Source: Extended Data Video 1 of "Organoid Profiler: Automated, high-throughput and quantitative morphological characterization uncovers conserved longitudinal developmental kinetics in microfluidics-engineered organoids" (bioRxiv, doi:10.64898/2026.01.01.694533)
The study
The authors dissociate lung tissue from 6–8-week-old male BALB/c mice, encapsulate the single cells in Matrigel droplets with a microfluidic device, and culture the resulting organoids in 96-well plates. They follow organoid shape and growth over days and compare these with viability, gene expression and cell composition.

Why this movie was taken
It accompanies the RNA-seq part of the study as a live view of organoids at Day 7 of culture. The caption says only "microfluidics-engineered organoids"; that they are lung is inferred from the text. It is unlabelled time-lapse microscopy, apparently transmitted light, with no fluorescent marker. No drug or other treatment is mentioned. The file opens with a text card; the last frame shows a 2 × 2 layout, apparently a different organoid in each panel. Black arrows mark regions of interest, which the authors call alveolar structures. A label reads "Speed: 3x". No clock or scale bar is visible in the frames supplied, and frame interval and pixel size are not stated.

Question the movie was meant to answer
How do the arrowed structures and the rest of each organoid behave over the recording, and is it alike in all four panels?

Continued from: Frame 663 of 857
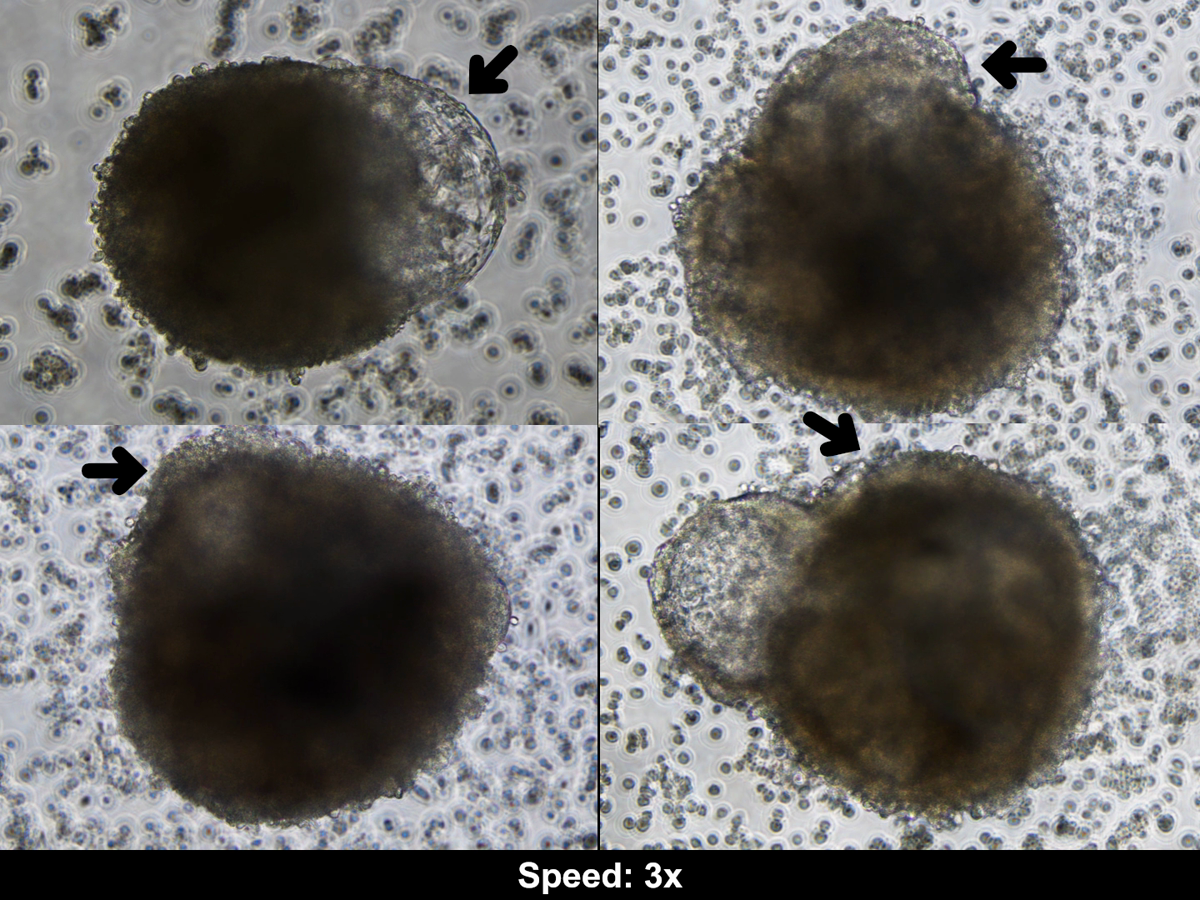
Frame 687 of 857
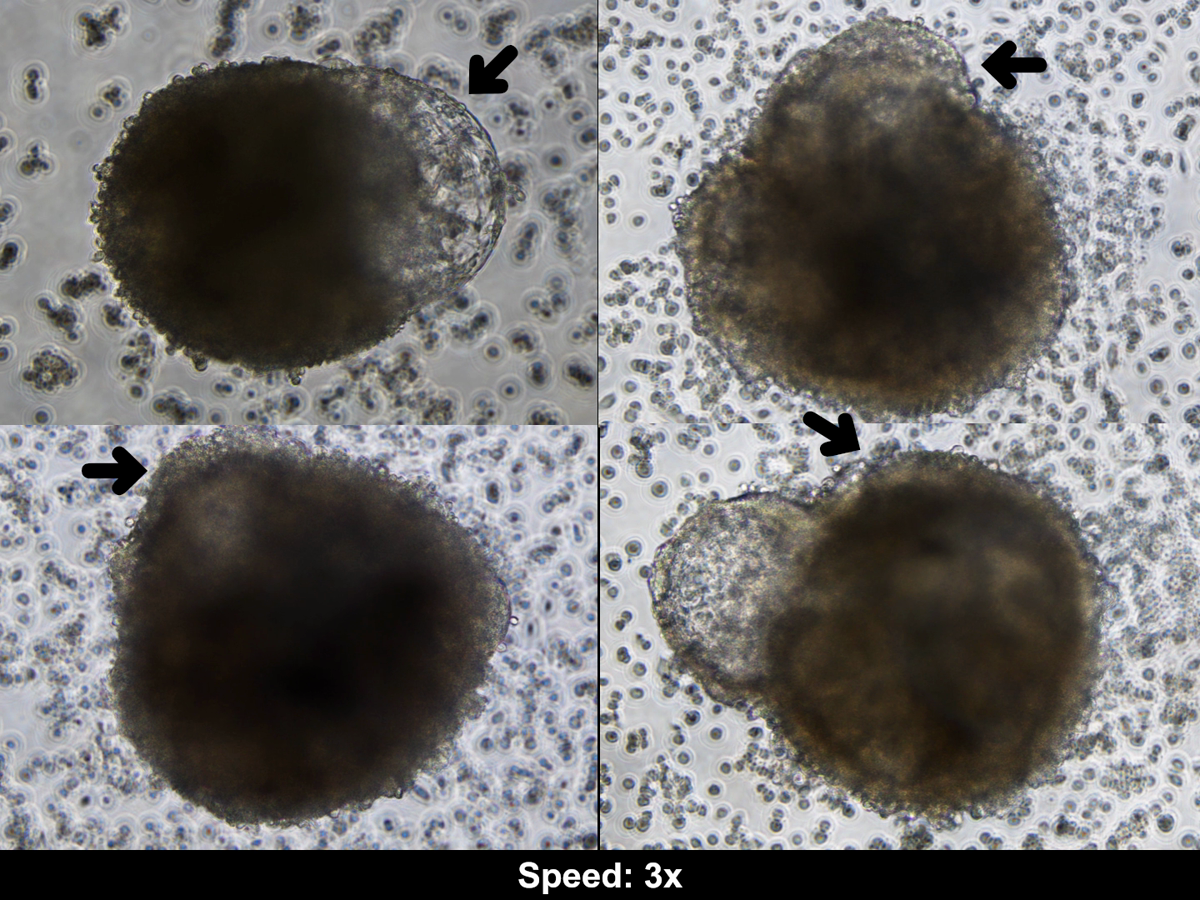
The broad-capped organoid contracts after a rest of about fourteen images. In the last image its arrowed flank is pulled inward, toward the dense body, by nearly a tenth of a loose cell's width, along the path it used before, while the loose cells beside it stay put. Such a long rest followed by a familiar pull suggests that its contractile cells fire at irregular times but remain mechanically attached in the same way.

The cleft organoid reveals a second active site just before this. Tissue on the flank away from the dome slides down the rim while the far edge slides to meet it, so the two converge by about a twentieth of a cell's width. The arrowed border hardly moves, so this organoid probably has more than one contractile group, and not all of them lie at the structures the authors marked.

The streaked dome is quiet. The most opaque organoid shows no pull, but it remains out of focus.

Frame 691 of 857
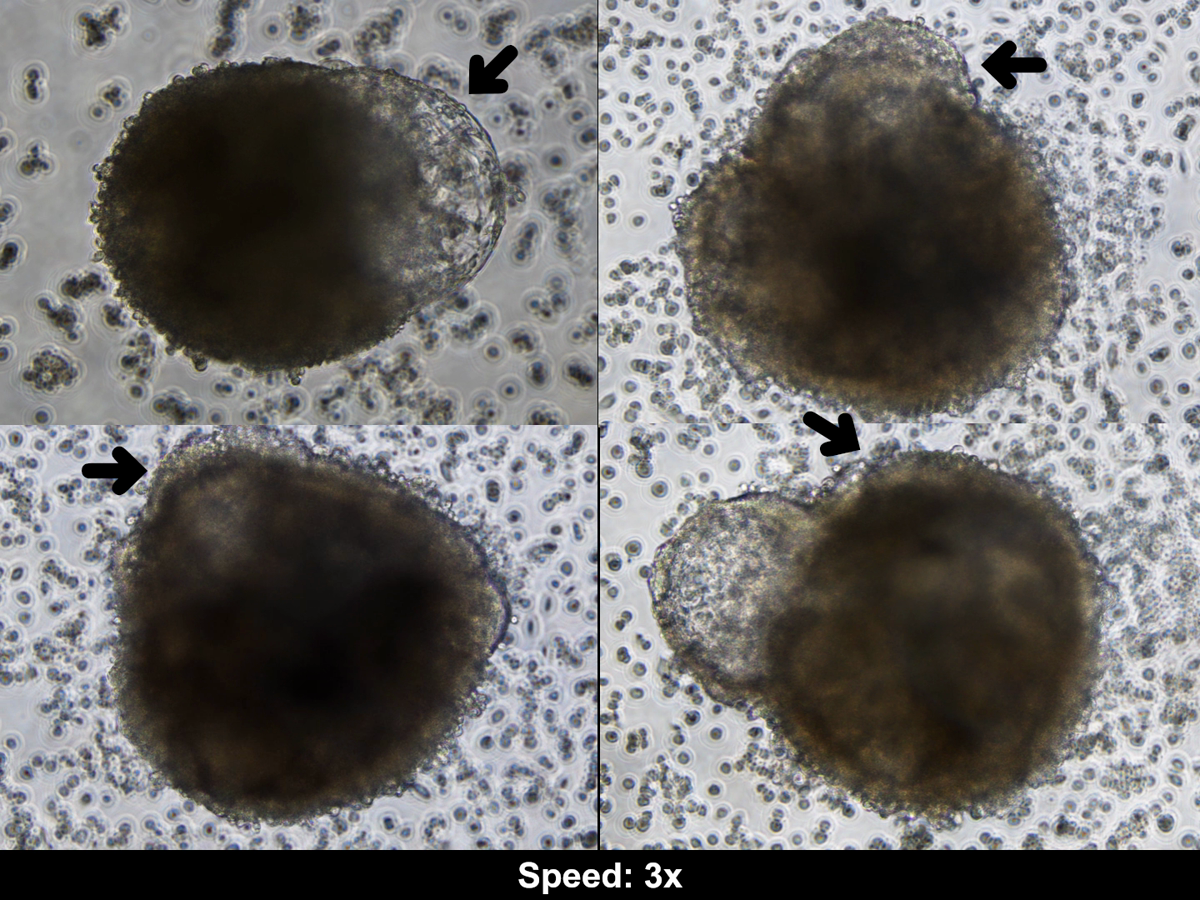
The streaked dome contracts while the broad-capped organoid relaxes. Within one image change, the dome's arrowed wall slides toward the tip and inward, and its streaks are drawn the same way, by roughly a tenth to a sixth of a loose cell's width. Wall and streaks had moved in separate bouts before, so their contractile groups can also act together. The broad cap's arrowed flank returns to its resting place, completing its twitch in about one image.

The abrupt change in the most opaque organoid is not a contraction: its rim and the detached cells all around it sharpen and shift together, as refocusing would make them do. Contractile cells could not move unattached neighbours. The sharper view shows a smooth, thin edge enclosing translucent tissue at the cap and a paler fringe over the shoulder. Both could be small epithelial sacs like the larger domes, though thin tissue over a dense core would look similar.

The cleft organoid rests.

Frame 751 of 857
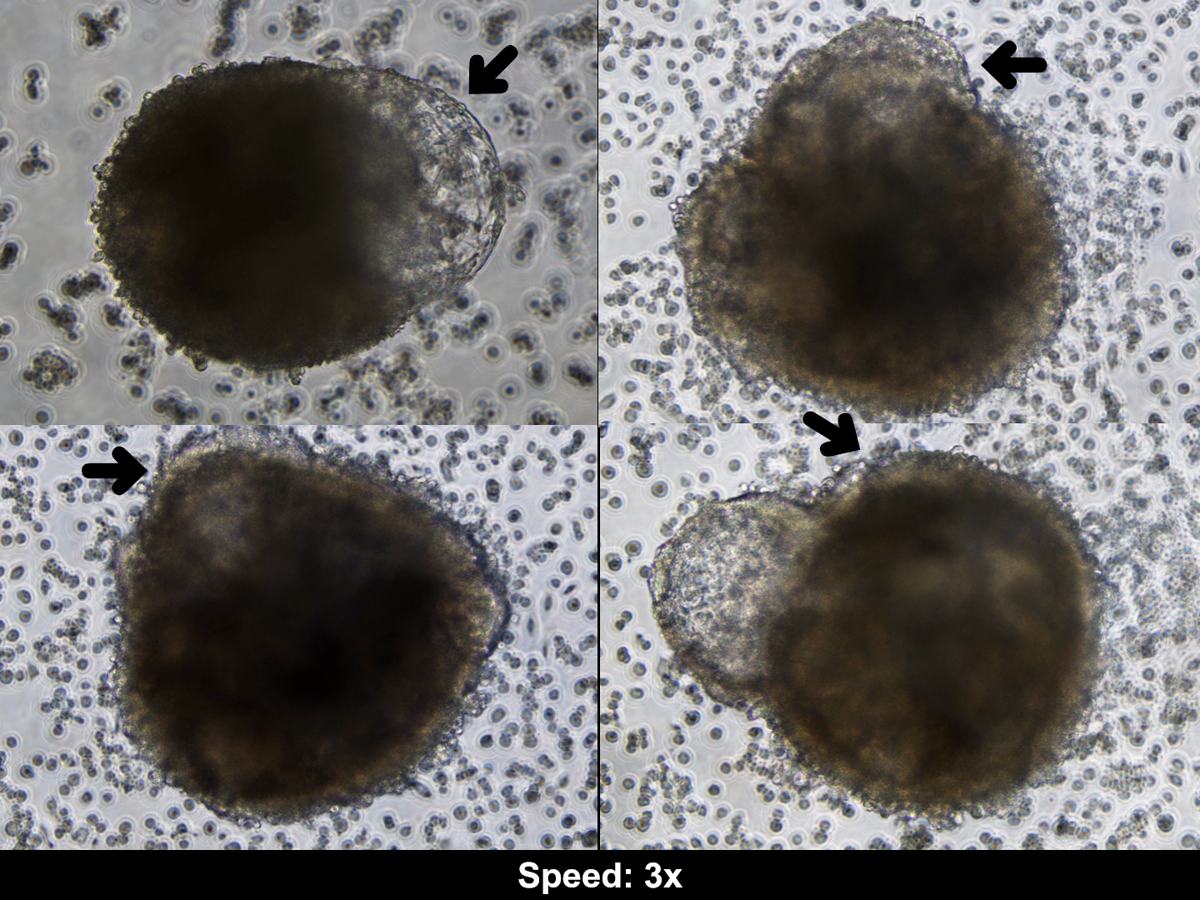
The streaked dome is the active organoid now. It relaxes from its last pull over one or two images, then contracts twice more: first the wall and streaks move together, and two images later the streaks are drawn inward by about a tenth of a loose cell's width while the wall barely moves. The streaks are thus either contractile cells themselves or tissue tied directly to them, and they shorten with or without the wall.

The cleft organoid's second site, on the flank away from its dome, twitches once as the interval ends, repeating its earlier converging motion. The broad-capped organoid rests.

The most opaque organoid's cap looks more pointed by the end, but this is not a pull. The loose cells around it sharpen in the same steps and the bright cell at the cap's tip fades out of view, so the focus has moved to another depth. Its arrowed shoulder, which did the pulling before, shows no contraction here.

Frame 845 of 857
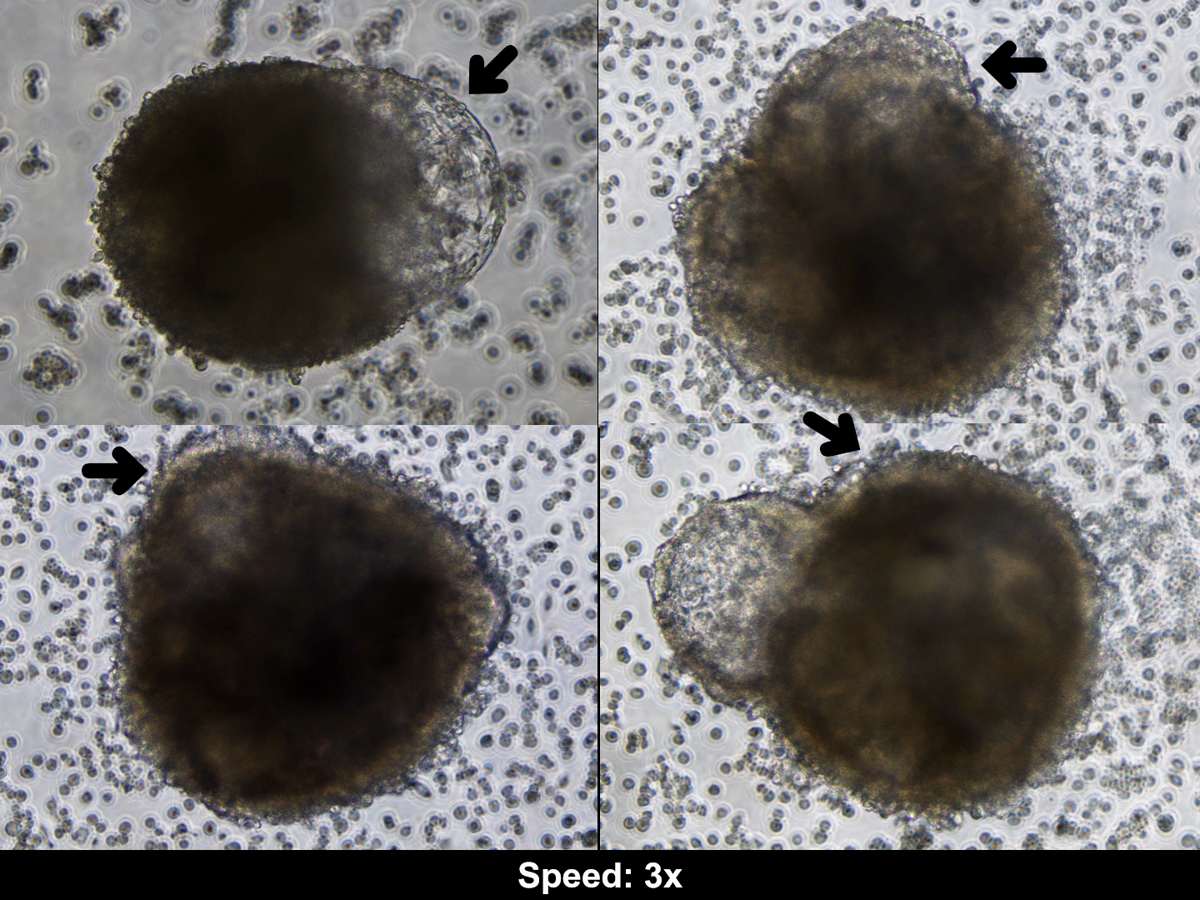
The organoids become mostly quiet. The cleft organoid gives two weak twitches at its arrowed border, two images apart and under half the size of its earlier ones. They follow the same path toward the dense body, so the same cells are probably firing, either fewer of them or caught near the end of relaxation. The broad cap's flank and the opaque organoid's shoulder hold still, and the streaked dome shifts only faintly after its earlier busy spell.

The opaque organoid's cap keeps its new look for the whole interval, about nine seconds if the timing assumptions hold, as expected of a settled focus and not of a muscle twitch that releases.

A lull this long in three organoids could be chance if each fires in irregular bursts. Light, cooling or loss of fresh medium on the stage could also depress excitability, but the movie cannot separate these. The domes return to the same resting shape, so the bursts have left no visible lasting shortening.

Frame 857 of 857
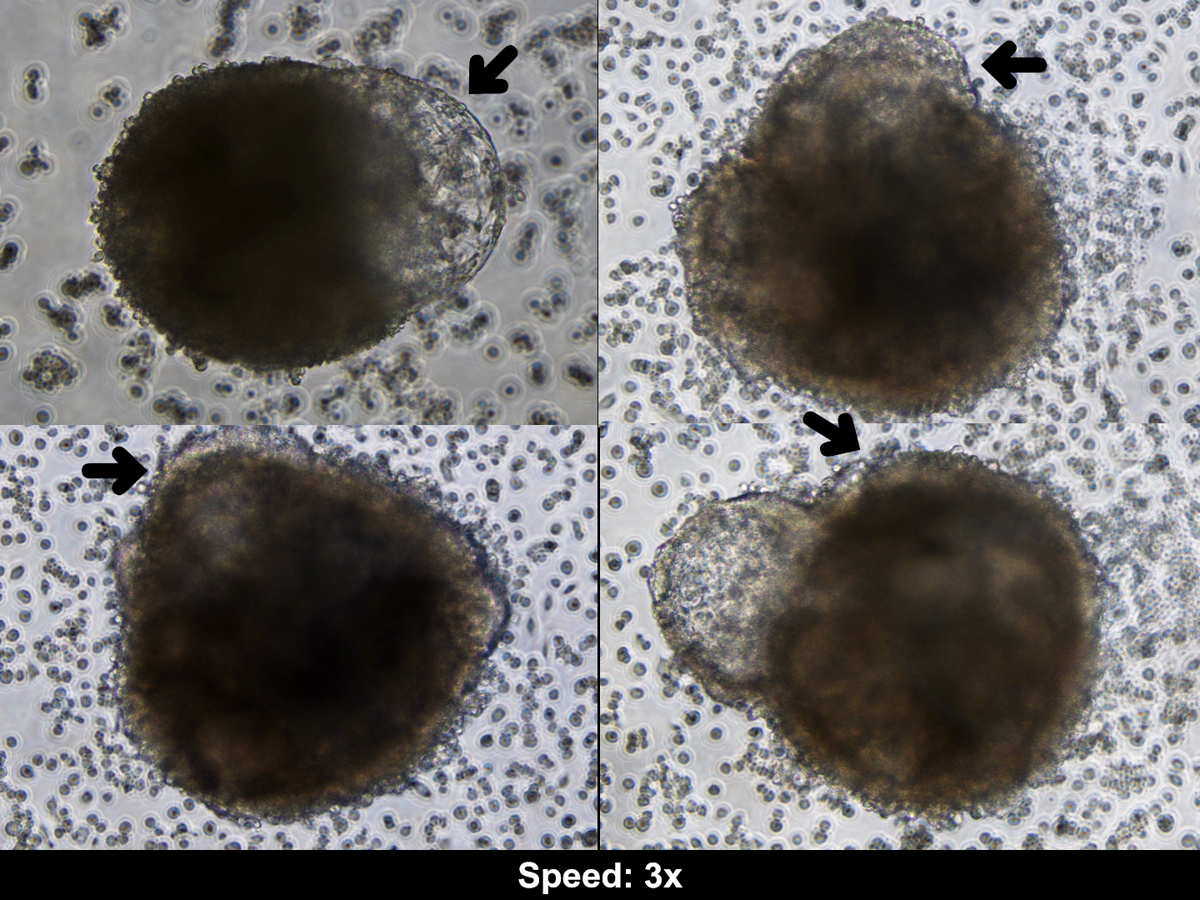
The organoids end the movie at rest. Only one new image arrives in this last stretch, about a second after the one before if the timing assumptions hold, and no arrowed site pulls between them. The most opaque organoid's rim shifts very slightly, and its loose cells change with it, so this is another small focus step. A single quiet pair of images says little about beating rate.

The resting shapes are the useful point here. The streaked dome keeps its curvature and the cleft its depth, so the tissue recoils elastically after its twitches, probably through stretched epithelium, matrix and surrounding gel.

The organoids differ in how much thin-walled, possibly fluid-filled tissue they have raised, probably because each droplet captured a different mix of epithelial and stromal cells. They may also have captured different numbers of contractile cells, which would help explain their unequal activity. Calcium imaging with markers for cardiac, skeletal and smooth muscle would show which cells fire.

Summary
Dissociated adult mouse lung cells have rebuilt themselves into dense organoids, at least three of which carry a thinner, translucent dome. In other lung cultures, epithelium inflates such sacs by ion-driven fluid entry; no marker shows that here.

All four organoids contract, weakly and locally, and then spring back. A new image appears only every ten frames, one per second if "3x" means three times real time at 30 frames per second, and most pulls last about one image. The most opaque organoid arrives contracted and releases by frame 171, then pulls clearly near frames 321, 361, 541 and 631, its tissue moving up to about a fifth of a loose cell's width. The broad-capped one twitches ten times between 191 and 681. The streaked dome shows about a dozen displaced images, mostly from 321 to 741. The cleft organoid twitches at its arrow near 211, 321, 421 and 621, and weakly at 791 and 811. The loose cells do not follow these pulls.

The cleft organoid's shift near 369 to 389, and the opaque organoid's blur after 629, sharpening at 691 and pointed cap at 751, are focus or stage changes, since the loose cells change too.

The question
The movie answers it largely: the arrowed structures do contract spontaneously, as the title card claims, with no treatment mentioned. Movement is strongest at or near each arrow and fades across the dense body. It is not alike in all panels. Size, timing and pattern differ, and most pulls in one organoid do not match those in another.

The caption's "rhythmic" is not established. In the broad-capped organoid, gaps between pulls range from two to fifteen images, followed by quiet from 691 to the end. Sampling once per image would miss brief twitches and distort any fast rhythm, so the counts are minimums.

The movie does not identify the motor. Brief pulls with full release fit striated muscle better than slow smooth muscle waves. The authors report raised embryonic skeletal genes (Myh3, Myh8, Tnni1) and lower smooth muscle markers, and infer that lung progenitors became skeletal muscle. Embryonic and neonatal myosins do mark developing and regenerating skeletal muscle (PMC4502549), and droplet-made mouse muscle organoids contract spontaneously, at low amplitude, by day 8 (PMC12078942). But carried-over muscle stem cells, or pulmonary-vein cardiomyocytes, which contract spontaneously and asynchronously in mouse lung slices (PMC3930634), could also move the tissue. Nor does motion at an "alveolar" structure show that its epithelium is contracting.

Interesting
1. The streaked dome has at least two motions: its streaks are drawn toward the dense body (321, 341, 501), while its wall slides toward the tip (331, 551, 581). Sometimes both move together (691). The streaks may be muscle cells, or fibroblasts or folds tied to them. The two patterns are clear; the identity is a guess. Calcium imaging at 30 or more images per second, followed by staining for skeletal, cardiac and smooth muscle myosins, would test it.

2. The cleft organoid has a second contractile site on the flank away from its dome (671, 751), where no arrow points. Contractile cells may therefore be scattered and not tied to alveolar structures. The motion is small but repeats along the same path. Whole-organoid motion maps registered to muscle and epithelial staining would test it.

3. Pulls come in irregular bouts. This could reflect few, poorly coupled muscle cells, or a regular fast beat seen through slow sampling. Faster recording would separate these. Blocking skeletal sodium channels with tetrodotoxin, or comparing lineage-traced lung progenitors with carried-over muscle cells, would help identify the source.

